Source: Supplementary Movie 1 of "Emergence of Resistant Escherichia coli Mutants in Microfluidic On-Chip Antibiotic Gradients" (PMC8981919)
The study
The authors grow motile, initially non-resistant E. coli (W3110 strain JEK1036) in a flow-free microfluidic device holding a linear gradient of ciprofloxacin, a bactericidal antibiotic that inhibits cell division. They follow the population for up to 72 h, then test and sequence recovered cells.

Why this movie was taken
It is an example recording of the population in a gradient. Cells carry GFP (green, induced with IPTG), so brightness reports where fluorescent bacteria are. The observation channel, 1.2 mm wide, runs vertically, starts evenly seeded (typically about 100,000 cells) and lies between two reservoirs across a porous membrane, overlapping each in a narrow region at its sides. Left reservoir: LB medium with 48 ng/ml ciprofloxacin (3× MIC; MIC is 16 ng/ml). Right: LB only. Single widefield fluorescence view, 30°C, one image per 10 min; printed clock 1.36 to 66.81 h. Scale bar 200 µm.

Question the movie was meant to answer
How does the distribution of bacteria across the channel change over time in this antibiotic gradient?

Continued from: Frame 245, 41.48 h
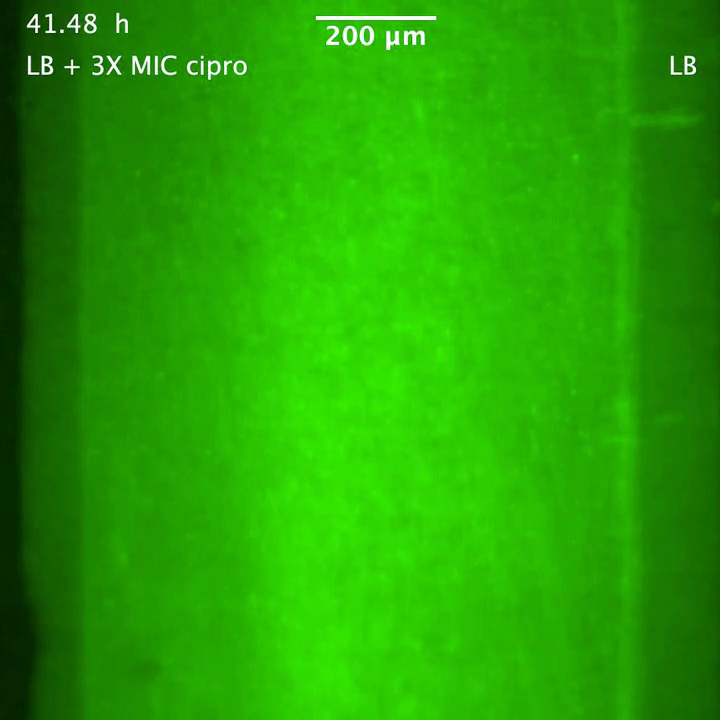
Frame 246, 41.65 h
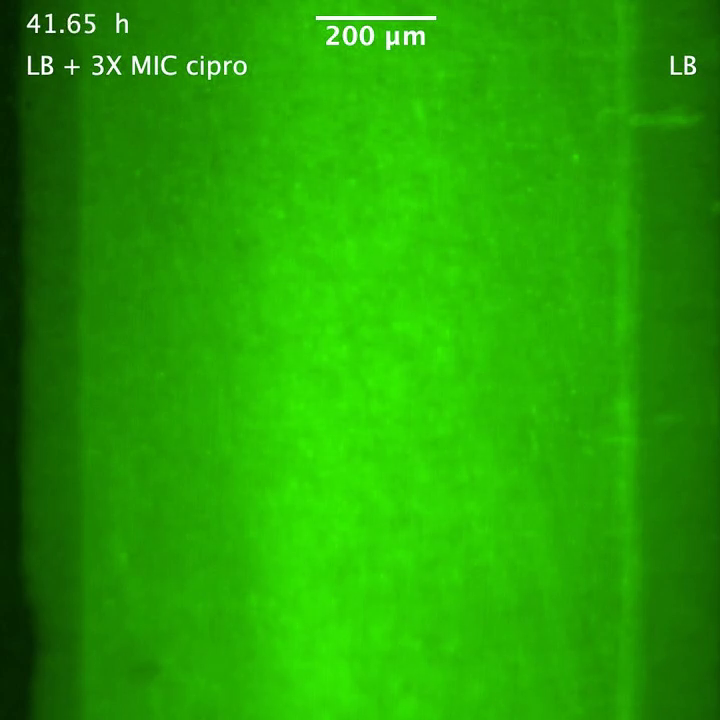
The E. coli population shows no measurable redistribution in these 10 minutes. The outer margin in the ciprofloxacin overlap, its lagging stretch and the mid-channel GFP maximum all stay in place. At the recent creep of about 2 µm per hour, the margin would move only about 0.3 µm, too little to see, so this neither confirms nor rules out continued slow growth.

The persistence of fine structure is more informative. Many GFP specks and darker patches, both in the drug-side interior and mid-channel, keep their positions, as do the streaks at the LB boundary. Freely swimming cells would scramble such a pattern within seconds to minutes, so much of the patterned signal probably comes from packed, entangled or surface-attached cells, though fixed device marks could add some specks. Swimmers could still contribute to the smooth glow between them. Immobility alone cannot distinguish arrested filaments from crowded, starved or dead cells.

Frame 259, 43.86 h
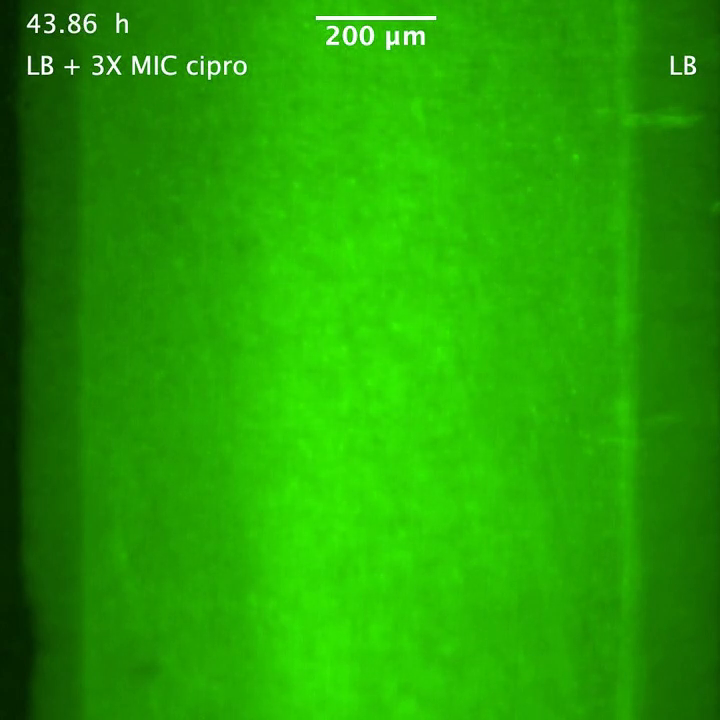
The E. coli population is close to a standstill across the gradient. Over 2.2 h the mid-channel GFP maximum, its border with the dimmer drug-side interior and the edge in the ciprofloxacin overlap all hold within about 1%. Any filling-in of the lagging stretch is only a few micrometres, about what the earlier creep of 1–2 µm per hour predicts.

Much of the mottled pattern and many specks now persist for hours, not just minutes. In LB at 30°C, unrestricted cells would double two or three times in this period, and such growth would be expected to push packed neighbours aside or brighten the layer. Neither is visible, so net growth is probably very low, through crowding, nutrient depletion, drug arrest or death. Balanced growth and loss could look similar.

The exception is beside plain LB, where the longest streak keeps brightening and its inner end moves roughly 10–15 µm farther into the channel, about 6 µm per hour, while its outer end stays in place. That suits a cell bundle that still grows or is drawn out where nutrients enter and drug is lowest. No resistant sector is expanding.

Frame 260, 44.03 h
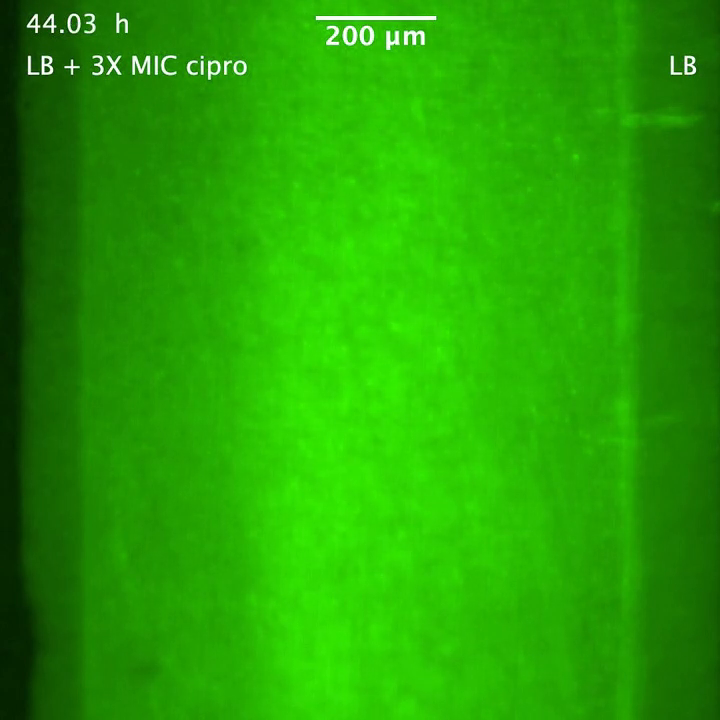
The E. coli population stays at a standstill: nothing measurable is redistributed in these 10 minutes. The edge in the ciprofloxacin overlap, the lagging stretch, the mid-channel GFP maximum and the streaks beside plain LB all hold their places. The recognisable specks and darker patches mid-channel also stay put, and the slight differences in brightness are no larger than flicker. This agrees with packed or attached cells and very low net growth, but 10 minutes is too short to exclude the earlier creep of 1–2 µm per hour.

Slow growth may itself help cells persist here. In other work, stationary-phase E. coli survived ciprofloxacin about 10,000 times better than growing cells, and survival rose with cell density (PMC12345145), so crowding could probably protect cells even above the MIC. The movie cannot test this, because dead cells may retain stable GFP for some time, and a steady signal does not show survival.

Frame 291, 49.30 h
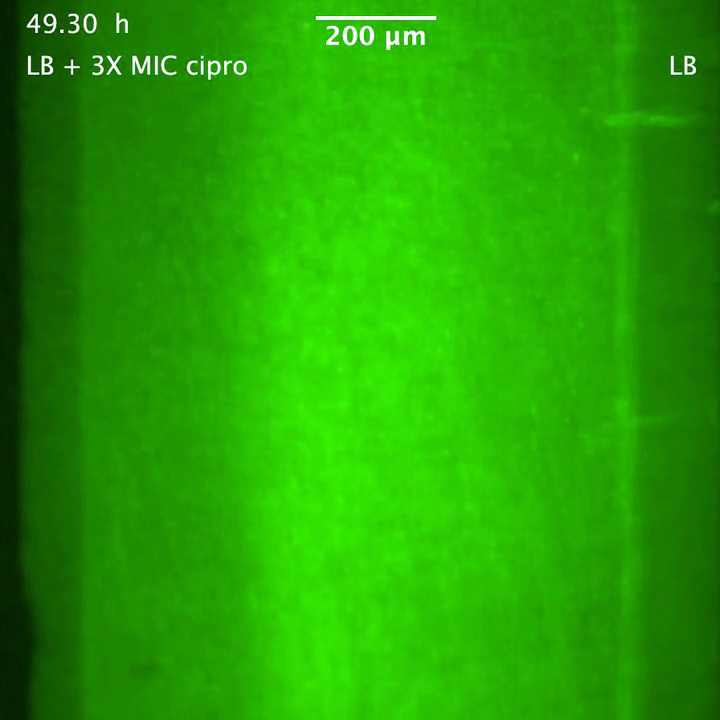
The E. coli population holds its ground, with net expansion into ciprofloxacin now essentially stopped, but cells on the drug side begin to lose signal. Over 5.3 h, the earlier creep of 1–2 µm per hour would have moved the margin in the drug-side overlap about 5–10 µm, but it gains only 1–2 µm. The drug-side interior dims by about 3% while the mid-channel GFP maximum rises slightly, so this is not fading of the whole image. Slow death and lysis could start this, as could cells losing GFP. Crowding, nutrient depletion and drug arrest could each explain the stopped front, as could growth balanced by loss.

A static distribution does not mean every cell is fixed. Some specks and the dark drug-side patch persist, but the finer mid-channel mottling partly changes, so cells probably still shift or turn over slowly. Beside plain LB, the longest streak extends roughly 40 µm farther into the channel, about 7 µm per hour, while the fainter streaks fade or rearrange. That favours movable cell bundles, through growth or sliding, over device marks. No resistant sector is expanding.

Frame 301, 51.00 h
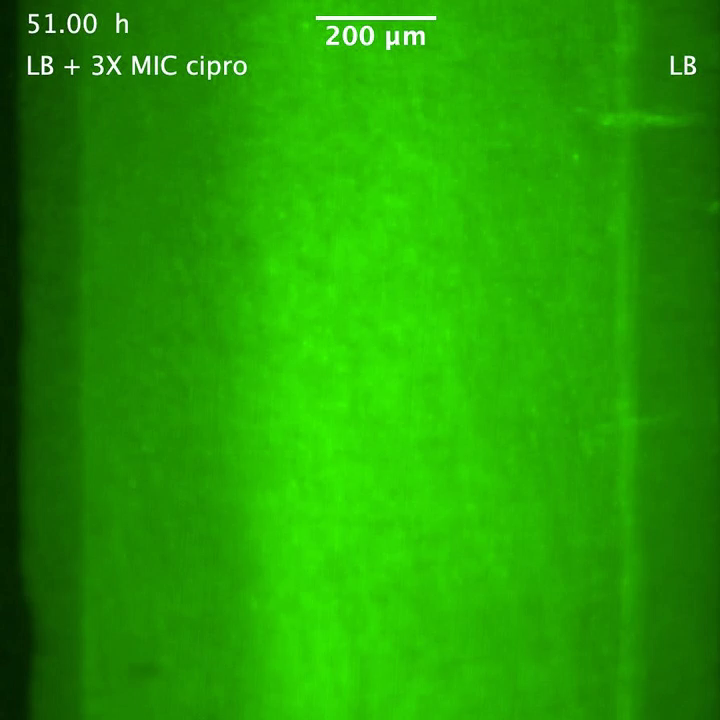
The E. coli population stays at a standstill across the gradient. Over 1.7 h, enough for one or two unrestricted doublings, the margin in the ciprofloxacin overlap, its lagging stretch and the border of the mid-channel maximum all hold their positions. The drug-side interior continues its slow loss, dimming about 2% relative to mid-channel; a 3% dip of the whole image in the same interval is probably the illumination.

The side near plain LB, where ciprofloxacin should be almost absent, does not brighten either. The drug therefore cannot be the only brake: crowding or nutrient depletion probably limits net growth there, with drug arrest or killing perhaps adding to it toward the other reservoir.

Beside LB, the inner end of the longest streak sharpens and reaches roughly 5 µm farther into the channel, more slowly than before, while the fainter streak changes slightly in outline. This weakly supports movable cell bundles, but cannot separate growth from sliding. No resistant sector is expanding.

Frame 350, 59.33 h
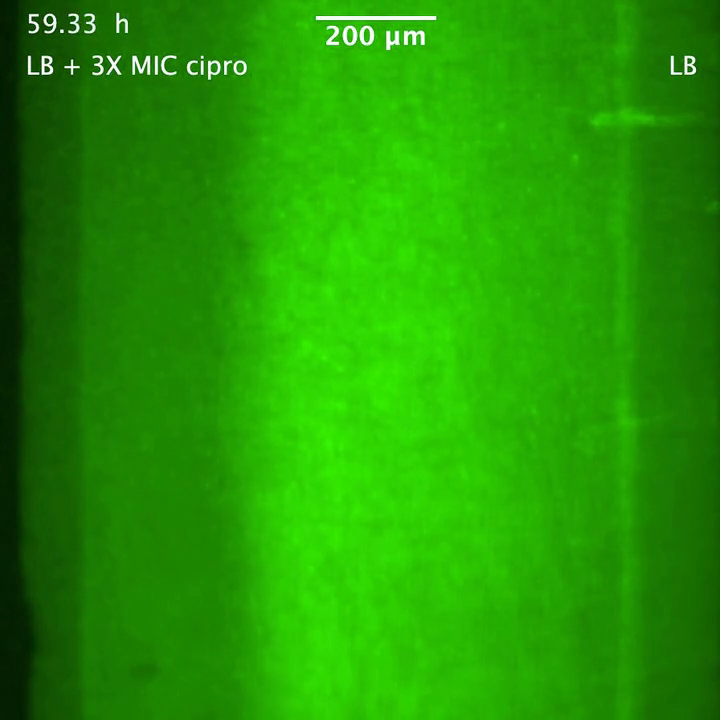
Net expansion of E. coli remains stopped, and cells on the ciprofloxacin side keep slowly losing ground. Over 8.3 h the drug-side interior, at roughly 2–3× MIC if the gradient is still linear, becomes about 8% dimmer and smoother. Many of its specks fade while the mid-channel GFP maximum nearly holds, so the border between them stands out more sharply and shifts at most about 10 µm toward plain LB. Gradual death and lysis could do this, with released GFP diffusing into a smooth haze. Cells dispersing, or losing GFP without dying, would look similar. The dimming is modest, so this is not a population collapse.

The margin in the ciprofloxacin overlap and its lagging stretch stay in place: even 1 µm per hour would have added about 8 µm, so the earlier creep has essentially ended.

Beside plain LB, the longest streak thickens and its inner end gains about 13 µm, while the fainter streak dims. This suits a slowly growing or sliding cell bundle. No resistant sector is expanding.

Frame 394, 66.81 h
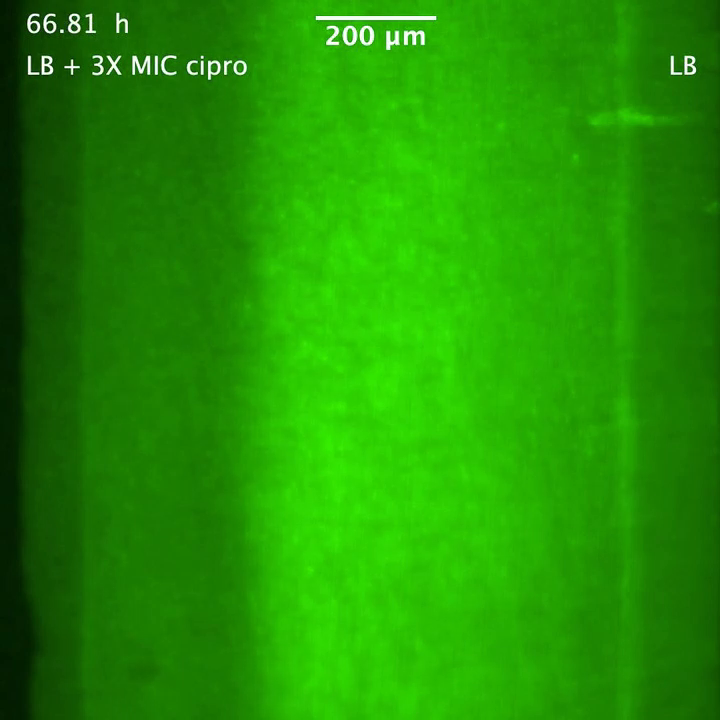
E. coli above roughly 2× MIC continue a slow loss of GFP, while the rest of the population nearly holds. Over 7.5 h the drug-side interior dims by another 7%. The mid-channel maximum loses only 1–2% and keeps much of its coarse mottling, so the border between them steepens and retreats roughly 10–20 µm toward plain LB. This border now runs almost straight along the channel, near 32 ng/ml if the gradient is still linear, which suits dose-dependent killing and lysis. Dispersal or falling GFP in living cells still fits.

The margin in the ciprofloxacin overlap and its lagging stretch stay put, so cells lose signal without vacating the territory. Beside plain LB, the long streak stays bright, but its inner end gains only about 4 µm and the fainter streak almost disappears, so growth or sliding there has nearly stopped.

Overall, the population crossed the gradient along a broad front that slowed as the dose rose, filled most of the drug-side overlap by about 34 h, then stalled with its GFP maximum mid-channel. No resistant sector appeared, but the movie cannot establish resistance or viability.

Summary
Motile E. coli grow on LB from both reservoirs, but ciprofloxacin enters from only one. By trapping gyrase on cut DNA it blocks division and kills, so position largely sets dose. Early GFP is too weak to map, but it rises at both edges, faster on the drug-free side. By about 5 h cells form a dense band there, while sparse cells elsewhere gain some GFP until 7–8 h, then stall. The front invades at 60–70 µm per hour and passes the estimated MIC line near 9 h. The dense edge then slows, and from about 12 h the outer margin slows too, to about 30 µm per hour by 22 h, behind a dimmer, lobed fringe of possibly division-arrested filaments. The margin enters the drug-side overlap at 22–25 h, occupies most of it by about 34 h, and has essentially stopped by 49 h. Crowding or nutrient shortage probably contributes, because cells beside plain LB stall too and dim from about 18 h. From about 44 to 67 h, GFP above roughly 2× MIC declines by about a fifth, perhaps through death and lysis, while the mid-channel maximum persists.

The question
The visible population shifts from the drug-free edge (4.93 h) to nearly half the channel (10.71 h), then across the interior into the drug-side overlap (25.50 h). It largely fills that overlap by 33.83 h and then stays there, with GFP brightest mid-channel (43.86 h), dimmer beside plain LB and dimmest on the drug side (66.81 h). The movie answers this clearly for GFP distribution after about 5 h, but only partly for bacteria: early cells are too dim to map, no cells are resolved, and stable GFP may outlast viability. Doses assume a linear gradient. No distinct resistant sector appears, but resistance cannot be judged.

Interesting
1. The front crosses the estimated MIC line almost all together, at doses where sparse cells ahead of it have stalled, and then slows gradually. Density-dependent tolerance or growing filaments could explain this, as could nutrient supply or a weaker gradient than assumed. In other work, tolerance to ciprofloxacin rises with cell density (PMC12345145). I am confident of the motion, but not the cause. The study's second 3× MIC recording shows a slower, ragged front, so this pattern is not the only outcome. Tests: image single cells with an SOS reporter, measure the gradient with a tracer, and vary seeding density.

2. A nearly straight border near 2× MIC sharpens late (43.86 to 66.81 h), with the brightest GFP on its lower-dose side. It could mark a killing threshold, or differences in packing or GFP per cell. I am confident of the border, but only moderately of dose-dependent loss. Tests: viability dye, plating by position, and shifting the drug concentration to see whether the border follows.

3. Streaks over 100 µm long appear beside plain LB. The longest starts inside the overlap, extends into the channel by up to 7 µm per hour while the population stands still (43.86, 49.30 h), and persists to the end (66.81 h). They may be attached filament bundles or biofilm; my confidence is low. Tests: high-magnification imaging, matrix staining and a drug-free control.

